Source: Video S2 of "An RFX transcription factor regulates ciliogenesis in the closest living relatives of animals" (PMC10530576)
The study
The authors edit genes for transcription factors (RFX family and FoxJ1) in S. rosetta by CRISPR, and compare mutant and wild-type cells in growth, cilia and gene expression. A choanoflagellate cell normally carries a single apical cilium surrounded by a collar of actin-filled microvilli. Cells are cultured with prey bacteria, Echinicola pacifica.

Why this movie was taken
It is the second wild-type (cRFXa WT) example in the live ciliogenesis assay, a control for the mutants. Slow-swimmer cultures were put in 10% glycerol at −20°C for 7 min to sever cilia, then cells were stuck to a poly-D-lysine-coated dish and flooded with artificial sea water. Imaging is label-free DIC, 100× oil objective; no fluorescent marker. Stacks of 10 z-slices over 10 µm were taken every 30 s for 60 min; whether the movie shows one plane or a projection is not stated. Single panel. Clock in min:s; it reads 00:00 again in the last frame, at 60 min. Scale bar 5 µm.

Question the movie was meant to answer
What happens at the apical end of a wild-type cell in the hour after its cilium is removed, and when?

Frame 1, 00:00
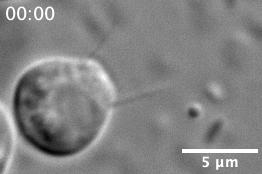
The cell is a single *S. rosetta*, a bacterivore that normally beats one apical cilium to swim and draw water through a surrounding collar of actin-filled microvilli, where prey bacteria are trapped and then engulfed. The cilium is a microtubule axoneme growing from a basal body docked beneath the apical membrane. In other ciliated eukaryotes, intraflagellar transport delivers tubulin to the growing tip, and severing the shaft usually leaves a basal body from which it can regrow. The assay asks whether and when this wild-type cell rebuilds its cilium, setting the standard for the transcription factor mutants.

At the start, the cell is rounded, about 6.5 µm across, with an intact outline and granular, probably vacuole-rich cytoplasm, so it seems to have survived the glycerol and cold. Its apical pole is probably the flattened facet: a thin, straight process about 4 µm long leaves one edge and a fainter, shorter one leaves the other, as expected for collar microvilli flanking the ciliary site. No cilium is visible between them, consistent with deciliation, although a short stub or one outside the focal plane could be missed. The longer process might itself be ciliary, but its thinness and marginal position favour a microvillus. Bacteria, presumably *Echinicola*, lie nearby.

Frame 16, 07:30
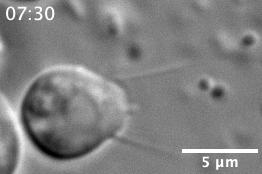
The cell has probably begun rebuilding its cilium. A short nub, about 0.6 µm long, now projects from the middle of the apical surface between the flanking processes. It is discernible by 06:00 and still there at 07:30, so it is unlikely to be a passing bacterium. Its central position fits a basal body that survived severing and is now extending an axoneme, probably supplied with tubulin by intraflagellar transport. A short microvillus or membrane protrusion remains possible until it elongates.

The apical pole also turns by roughly 40° and bulges forward, making the cell more pear-shaped. This may reflect cortical actin remodelling and recovery from osmotic stress, though some of the change could be a changed view of the turning cell. The two long processes keep their places at the apical rim, strengthening their identification as collar microvilli. Behind the apex, a smooth round body, probably the nucleus, becomes clearer, while basal granules and vacuoles keep rearranging, suggesting active cytoplasm.

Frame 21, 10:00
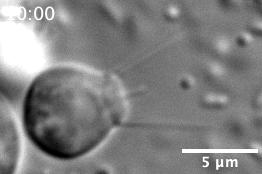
The cell is now probably extending its new cilium. The central apical nub has lengthened from about 0.6 µm to 1.1–1.4 µm and narrowed into a short rod, growing at roughly 0.2–0.3 µm/min. *Chlamydomonas* flagella regrow at a comparable early rate, fitting axoneme assembly at the tip, where intraflagellar transport would deliver tubulin. Its persistent site midway between the flanking processes makes a random membrane protrusion less likely, although a growing microvillus is not excluded. It shows no clear beating, though 30 s sampling could miss it.

The collar processes and the new rod tilt together by about 20°, so the whole apical pole is turning as a unit rather than the microvilli bending separately. The lower microvillus looks longer, about 6 µm, but probably lies more fully in focus rather than having grown. The cell also becomes rounder again, so the earlier pear shape was at least partly transient or a matter of view. A large out-of-focus body, probably another cell, arrives beside it and may be nudging it.

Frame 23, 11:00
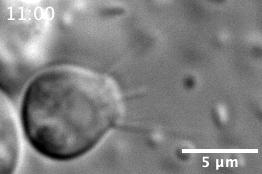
The cell is probably still extending its new cilium. The central rod is now about 1.6 µm long and stands out more clearly from the apical membrane. A gain of about 0.2–0.3 µm in one minute is close to the measurement error, but it fits the earlier rate and suggests continued axoneme assembly. The rod keeps its direction and shows no visible bending, so there is still no evidence of beating.

The lower microvillus swings outward by about 8° while the rod does not, so here it pivots or bends independently instead of turning with the whole apex. A bacterium lies beside its shaft, perhaps touching it, but one frame cannot distinguish prey capture from a chance pass. The upper microvillus almost vanishes, probably because it leaves the focal plane rather than retracting within 30 s. Basal vacuoles change arrangement between successive time points, showing that the cytoplasm remains mobile, while the probable nucleus stays in place behind the apex.

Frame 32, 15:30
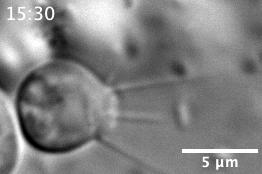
The cell is steadily lengthening its probable cilium. The central rod grows from about 1.6 to 2.8–3.0 µm in 4.5 min, or roughly 0.3 µm/min, with no sign of slowing. This sustained growth from one central site strengthens the case for axoneme assembly, probably fed by intraflagellar transport, over a passing membrane protrusion. The rod stays straight, so beating is still not evident, and it remains much shorter than the flanking microvilli.

The upper microvillus is visible again by 12:00 and now reaches at least 6 µm, confirming that it had left focus rather than retracted. From 12:30 both microvilli and the rod swing the same way, the rod by about 15° and the microvilli by 20–35°. The apex therefore turns largely as a unit, with some flexing or tilting of the collar. Neighbouring cells crowd the body and its adjacent side flattens by 15:00–15:30, so pushing may contribute, although turning began earlier. Bacteria pass the collar, but none is visibly captured.

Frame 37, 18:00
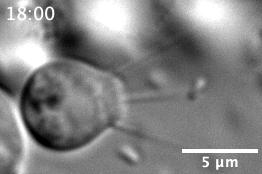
The probable cilium keeps lengthening as the apical pole rocks back toward its earlier orientation. The rod grows from about 2.9 to 3.5–4 µm in 2.5 min, consistent with its previous 0.3 µm/min and continued axoneme assembly. A bacterium near its tip at 17:30 and 18:00 makes the endpoint uncertain. The rod remains straight, with no evidence of beating.

From 16:30 to 17:30, the rod and both microvilli swing together by about 15–20°, then partly return by 18:00. This shared motion points to tilting of the whole apex rather than a ciliary stroke. The apex also protrudes again as a broad neck, perhaps through cortical actin contraction, though a changed view could contribute. The upper microvillus fades, probably by leaving focus.

A probable bacterium stays near the lower microvillus base from 16:30 to 17:00, and perhaps 17:30, suggesting brief adhesion, but no engulfment is visible. Dark bodies become compact in the basal cytoplasm, probably food vacuoles or granules shifting within the cell or focal plane.

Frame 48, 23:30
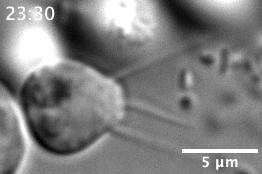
The cell continues building its probable cilium, which now also moves independently of the collar. The rod is clear for about 3.5 µm from 19:00 to 21:30, but at 22:00 it lies straighter in focus and can be followed, faintly at the end, to about 5.5 µm. The roughly 4.7 µm visible at 23:30 is therefore a lower limit set by focus. Growth since 18:00 still averages about 0.3–0.4 µm/min, with no clear slowing, as expected while axoneme assembly continues at the tip.

The rod rocks rather than drifts: it tilts toward the lower microvillus by 21:30, returns to the collar midline at 22:00, and tilts about 20° the same way again by 23:30, while the microvilli shift only about 5°. Whole-apex tilting no longer explains this motion. The rod also curves gently at 20:30–21:30. Passive flexing or early, weak dynein activity would both fit; regular beating is not evident, though 30 s sampling could miss it.

Dark basal bodies, probably food vacuoles, shift toward the crowded side. Bacteria gather beyond the collar by 23:30, without visible capture.

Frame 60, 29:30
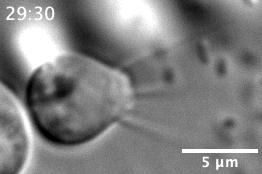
The probable cilium is now long enough to match the visible collar, and it moves on its own. It reaches 6–7 µm by 24:30–25:30 and about 7.5–8 µm at 27:30, when it lies most fully in focus. From the 5.5 µm seen at 22:00 this is about 0.3–0.4 µm/min, so growth has continued to near collar length without an obvious slowdown. The drops to about 3 µm at 28:00 and 29:30 are more likely loss of focus than disassembly, since the shaft is 5–6 µm again at 28:30 and 29:00.

Between 25:30 and 26:30 the shaft swings about 25° back toward the collar midline while the microvilli barely follow, and it curves gently at 25:00, 26:00 and 27:30. That strengthens its identity as a cilium. Weak dynein-driven bending is possible, but so is passive drift, and no regular beat can be resolved at this sampling.

Bacteria lie near the upper microvillus at 27:30 and 29:30, without visible engulfment. One dark basal body persists while lighter vacuoles rearrange around it, so the cytoplasm remains active.

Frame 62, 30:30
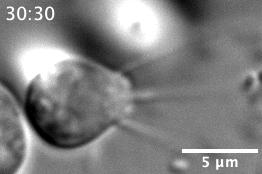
The probable cilium has kept its length, so its apparent shortening at 29:30 was not disassembly. By 30:00 it is again straight and traceable for about 7 µm from the central apical site, and at 30:30 it is fainter but still visible for at least 6 µm. Going from 3 to 7 µm in 30 s would far exceed its earlier growth of about 0.3 µm/min, so the shaft more likely tilted back into focus. Net growth cannot be judged here.

At 30:30 the shaft changes character: its proximal 1.5 µm or so stands out more strongly and looks thicker, while the rest fades and spreads. Membrane or material accumulating at the ciliary base would do this, but so could a bacterium or microvillus lying against it, or movement during exposure, so beating remains unproven. Bacteria cluster near its tip at 30:00, and those beside the upper microvillus are gone by 30:30. Ciliary flow is possible, but bacterial motion or currents from neighbours would explain this too, and no capture is visible.

The dark basal body, probably a food vacuole, looks rounder at 30:00 and leaves its place by 30:30, probably by moving within the cytoplasm or out of focus. The cell body also shifts slightly while the apex stays put.

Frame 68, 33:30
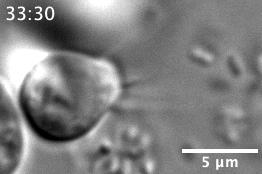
The cell's nearly full-length cilium thickens and kinks at its base, then can no longer be followed, so it may be being taken back or lost. At 31:30 the shaft still reaches about 7.5 µm, no longer than at 27:30, so elongation has probably slowed. Its proximal 1.5–2 µm, however, now stands out about twice as strongly as it did up to 30:00, as if the base had swollen.

From 31:00 to 32:00 the shaft swings about 20–25° toward the lower microvillus while the collar barely moves, and at 32:00 a faint stretch beyond it appears to turn back the other way. By 32:30–33:00 it is sharply kinked within the first micrometre. Dynein-driven bending could do this, but a swollen, folding base also fits a cilium starting to collapse toward the cell; a bacterium stuck to the base is a third possibility.

Between 33:00 and 33:30 the apex rounds into a smooth bulge and only faint streaks remain ahead of it. The upper microvillus fades too and basal vacuoles change arrangement, so rolling of the cell contributes, but it does not exclude ciliary resorption. Neighbours could drive the rolling. Bacteria accumulate beside the lower collar from 31:30, perhaps helped by flow, without visible capture.

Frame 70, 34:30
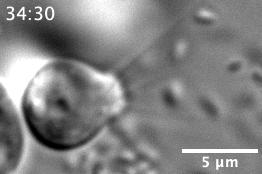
The cell has probably lost or withdrawn its regrown cilium. At 34:30 the central apical site looks bare, although the apical outline is sharp and the upper microvillus can be followed for at least 5 µm, so defocus alone is an unlikely explanation for a shaft that was 7.5 µm long at 31:30. Faint streaks at 33:30 and 34:00 could be its remnant or defocused microvilli. The swollen, kinked base at 30:30–33:00 and the apical bulge at 33:30 favour collapse into the cell over clean severing, though neither is seen directly. In other recordings of this assay, of mutant cells, a regrowing shaft thickens, folds and vanishes into the apex within one to two minutes. In *Naegleria*, flagella fold onto the cell and fuse with its membrane within milliseconds, often leaving a small bulge (PMC11772885). A cilium beating too fast to be caught remains possible.

The collar also splays into a wide funnel and the apex draws out into a blunt neck. The upper microvillus already points outward at 34:00, before the neck sharpens. Cortical actin remodelling could drive both, but rolling contributes, since the body shifts about 0.4 µm.

Bacteria reach the lower collar base at 34:00 and remain nearby, without visible engulfment.

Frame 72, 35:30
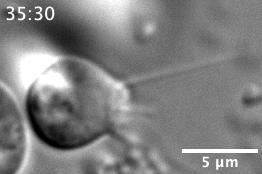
The cell narrows its collar again and may already be starting a new cilium. Where the apex was bare at 34:30, a faint streak about 1 µm long appears at 35:00 and extends to about 1.5–2 µm at 35:30, from the central site that carried the first shaft. A new axoneme growing from the surviving basal body would look like this, but other faint streaks run almost parallel to it, so microvilli seen obliquely or the base of a blurred older cilium remain possible.

The wide funnel at 34:30 was a brief posture or view rather than lasting remodelling. By 35:00 the upper microvillus has swung inward by about 20°, and it moves only a few degrees more by 35:30, while the lower edge hardly changes. It is now traceable for about 7–8 µm, having probably come better into focus rather than grown. Its origin at the apical rim argues against its being the cilium.

The blunt neck relaxes into a flatter apical face as the body shifts slightly and its vacuoles rearrange, which fits some rolling of the cell. Bacteria ahead of the apex disperse while the clump beside the lower collar persists; neither flow nor engulfment is demonstrated.

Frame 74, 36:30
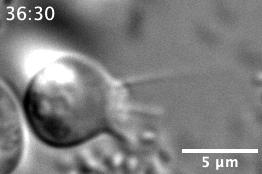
The cell now carries a short shaft at the central apical site, probably a cilium at an early stage of growth. By 36:30 it is single, blunt-ended and about 2.4 µm long, where there was a faint streak of 1.5–2 µm at 35:30 and a bare apex at 34:30. A crisp, blunt end is what a tip in focus looks like; a long shaft leaving the focal plane should fade gradually. The sequence therefore favours loss of the first cilium and regrowth from the same site, although a longer shaft bent steeply out of focus is not excluded.

A sharply curved object about 2 µm ahead of the apex at 36:00 could be part of a bent shaft, but its size and outline fit a passing bacterium at least as well. Rhythmic beating remains unproven.

The upper microvillus moves inward by another 6° or so, continuing the collar's narrowing, and its far end fades, probably out of focus. The vacuoles rearrange at each time point while the body shifts slightly, fitting cytoplasmic motion plus rolling. Bacteria still cluster beside the lower collar, without visible engulfment.

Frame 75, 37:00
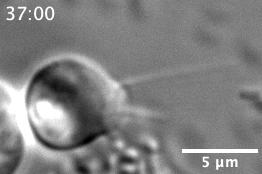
The cell keeps its short central shaft, with no resolvable change in 30 s. It leaves the same apical site and is visible for about 2.4–2.8 µm, now fading gradually and leaning a few degrees toward the lower collar. The fade makes the tip less certain here, but it does not reveal any long hidden shaft beyond, so this frame alone cannot separate a young cilium from the near part of an older one. So small a tilt does not show beating.

The collar has stopped narrowing: the upper microvillus keeps its angle and is traceable again to about 7.5 µm, so its fading was loss of focus.

The basal cytoplasm appears to reorganise abruptly, but the large out-of-focus neighbour that overlay the cell disappears in the same 30 s, so its departure probably causes much of this contrast. Some vacuole movement inferred while it was there may share that cause. The body shifts only about 0.2 µm, and bacteria remain clustered at the lower collar without visible engulfment.

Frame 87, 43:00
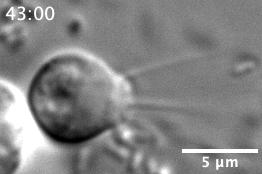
The cell is steadily extending its central shaft, which is probably a second cilium growing from the same site. It goes from about 2.5 µm at 37:00 to 3.2 µm at 38:00, 4 µm at 39:00, 4.7 µm at 41:00 and just over 5 µm at 41:30, about 0.5 µm/min, and ends quite sharply at 39:30, 40:00 and 41:00. Steady lengthening with a crisp tip is hard to get from an intact shaft tilting into focus, so loss of the first cilium near 34:00 and regrowth is now the better reading. At 42:30–43:00 the far end fades and length is no more certain than 5–5.5 µm.

This growth is about twice as fast as the first cilium's 0.25–0.3 µm/min. Recovered tubulin or newly made ciliary proteins might help: in *Chlamydomonas*, regeneration raises ciliary gene expression, peaking 20–30 min after growth starts (PMC11169674). Neither is shown here.

The shaft stays nearly straight, tilting toward the upper microvillus at 41:00 and back by 43:00, so no beat is resolved. At 37:30 bacteria touch its tip briefly. The upper microvillus swings outward by about 10° by 39:00, then largely returns. The bright basal patch fades by 39:00, revealing granular, vacuolated cytoplasm. Bacteria line the lower collar edge by 42:30, without visible engulfment.

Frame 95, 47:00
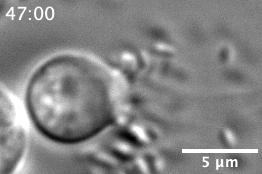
The cell again carries a probable cilium of about full collar length. The central shaft, just over 5 µm at 41:30, is traceable to 6.5 µm at 43:30, at least 7 µm at 44:00 and about 8 µm at 45:30, matching the longest first shaft. The 43:30 length lies close to the 0.5 µm/min trend since 37:00, so the faint 5–5.5 µm at 43:00 probably undershot the tip. The shaft has thus lengthened almost continuously from a short rod, which supports regrowth, although part of the gain after 43:30 is probably refocusing. Its drop to about 4.5 µm at 46:30 is probably defocus: at 47:00 a faint distal stretch lies 8 µm out. It tilts and curves only slightly, so no beat is resolved.

Bacteria now gather on both sides of the collar. They thicken along the lower edge through 45:00 and appear along the upper edge by 46:00, where the microvillus is soon hidden. Their number does not rise in the open water farther out, so they are being concentrated at the collar; ciliary flow would do this, but swimming or adhesion could too. A dark body at the upper rim from 45:00 to 45:30 may be a bacterium or a membrane fold; no engulfment is visible. Basal vacuoles keep rearranging behind the smooth region, probably the nucleus.

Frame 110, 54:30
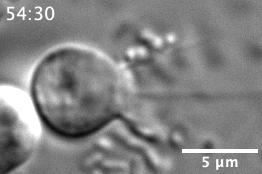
The cell keeps a long probable cilium, which outreaches the bacteria-lined part of its collar and bends repeatedly. It tilts toward the upper collar at 49:30 and is lost among broad curved shadows at 50:00–50:30. It arches with its distal part toward the lower collar at 51:00, and at 52:30–53:00 forms a shallow S whose distal part turns toward the upper collar, reaching the field edge more than 8 µm out. Changes of bend along one shaft fit dynein-driven activity better than rigid drift, but flow could contribute and 30 s sampling cannot show a beat. By 54:30 the shaft is straight and distinct for at least 8 µm, so it is probably not beating fast at that moment. Its full length cannot be measured.

Prey are now probably held on the collar. Bacteria line both edges by 48:00 and remain there to 54:30, marking out an open funnel. In *S. rosetta*, flow driven by the cilium brings prey to the collar (PMC4012994), although swimming and adhesion could contribute here. No engulfment is visible.

A ring-shaped basal body about 1.7 µm wide at 53:00, possibly a food vacuole, is gone by 54:30, perhaps out of focus. The neighbour's crowding probably nudges the cell.

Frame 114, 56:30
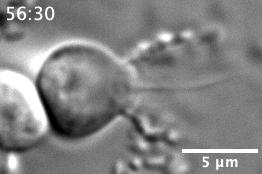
The cell's probable cilium keeps bending first one way and then the other, a further sign that it may be motile. Its distal half curves gently toward the lower collar at 55:00, looks nearly straight at 55:30 and 56:00, then curves toward the upper collar at 56:30, while the upper collar edge keeps nearly the same angle. Slow dynein-driven bending would explain this, but so could flow around the shaft, and 30 s sampling cannot resolve a beat. The shaft is traceable for about 8 µm at 55:00 and 7 µm at 56:30, fading distally, so this is not evidence of shortening.

Prey still line the upper collar, in a row about 5–6 µm long that persists to 56:30. That favours retention on the microvilli over chance passage. No engulfment is visible.

The neighbour advances about 0.5 µm and flattens the cell's basal side while the apex barely moves, so compression probably contributes to its pear shape. Basal vacuoles keep rearranging.

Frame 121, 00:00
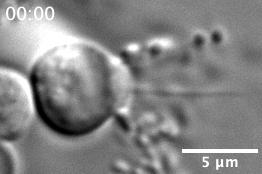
The cell ends the hour with a long probable cilium at its central apical site. The shaft is traceable to the field edge, about 8 µm, at 57:00 and for nearly as far at 60 min (the clock has reset), so its fading to about 3.5 µm at 59:30 was probably defocus. It stays nearly straight, with only slight, opposite tilts of its distal part at 58:00 and 58:30. Motility therefore remains unproven. Overall, this wild-type cell showed a nub by 6–7.5 min and a collar-length shaft by about 25–27 min, probably lost that cilium near 33–34 min, and regrew one to similar length by about 45 min.

As the neighbour withdraws by about 1 µm, the cell shifts slightly after it and becomes rounder, supporting compression as part of its pear shape.

Prey remain along the upper collar, with gaps by the end, and a dark body at the lower collar base may be a bacterium; no engulfment is visible. A dark cytoplasmic body, possibly a food vacuole, strengthens by 58:00, then gives way to smaller spots, through rearrangement or defocus.

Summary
A choanoflagellate's apical cilium is an axoneme growing from a basal body. In other ciliated eukaryotes, intraflagellar transport supplies tubulin to its tip. Its beating normally draws bacteria onto the surrounding actin-filled microvilli. This wild-type cell began rounded, with collar processes but no visible cilium. A central apical nub appeared by 06:00–07:30, reached about 1.25 µm by 10:00, 2.8 µm by 15:30 and 3.5–4 µm by 18:00, roughly 0.25–0.3 µm/min. It was about 5.5 µm at 22:00, collar-length (6–7 µm) by 24:30–25:30 and nearly 8 µm at 27:30. From 30:30 its base thickened, by 32:30–33:00 it was kinked, and by 34:30 the apex looked bare. A new shaft then lengthened from about 1 µm at 35:00 to 2.4 µm at 36:30, 4 µm at 39:00, 5 µm at 41:30 and 6.5 µm at 43:30, with a crisp tip and at roughly twice the first rate; it was about 8 µm by 45:30 and at 60 min. The cell therefore probably lost or withdrew its first cilium and built a second. The late shaft bent in alternate directions, but no beat was resolved. The apex alternated between flat, bulged and necked, partly through rolling and crowding. Bacteria collected by the lower collar from 31:30 and lined both edges by 48:00, without visible engulfment.

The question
The movie largely answers this: the cell rebuilds a probable cilium from the centre of its apical pole, starting within 6–7.5 min and reaching collar length by about 25–27 min. The bare apex at 00:00, nub at 07:30, rod at 10:00–18:00 and long shaft at 27:30 show this best. It probably does so twice: thick base at 31:30, kink at 33:00, bare apex at 34:30, short rod at 36:30, then steady extension to 43:30. Resorption is more likely than defocus, because the apex was sharp at 34:30 and the new tip was crisp, but a fast-beating or out-of-plane cilium is not fully excluded. In the companion recordings of mutant cells, shafts thicken, fold into the apex within one to two minutes and regrow. In the other wild-type recording the first shaft grows from about 4 to 16 min and then blurs as bacteria line the collar. Motility is unproven, the final length leaves the field, and without a marker the shaft's identity rests on position, growth and independent movement.

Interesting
1. The collar processes are present before the cilium returns, so the treatment may sever the axoneme while sparing actin microvilli. Moderately sure, since the cell before treatment is not shown. Image actin and tubulin markers before and just after treatment.

2. The first cilium probably collapses near 33–34 min, after its base swells and kinks, and a second grows about twice as fast. Fairly sure of the sequence, unsure of the mechanism: fusion with the apical membrane, as in *Naegleria* (PMC11772885), or shedding. Faster regrowth could reflect recycled tubulin or induced ciliary proteins. Film labelled axoneme and membrane in 3D through the loss, and repeat with less light and with a translation inhibitor; imaging or attachment stress could be the trigger.

3. Bacteria concentrate at the collar, on the lower side from 31:30 and on both edges from 46:00–48:00, while open water farther out does not fill. Both rows form once the second cilium is long, so a restored feeding current is plausible, but the early lower clump persisted while the apex looked bare, so adhesion or swimming matters too; low to moderate confidence. Compare bead flow and capture at high frame rate in regrowing cells and cells kept without cilia, and use labelled bacteria to detect engulfment.

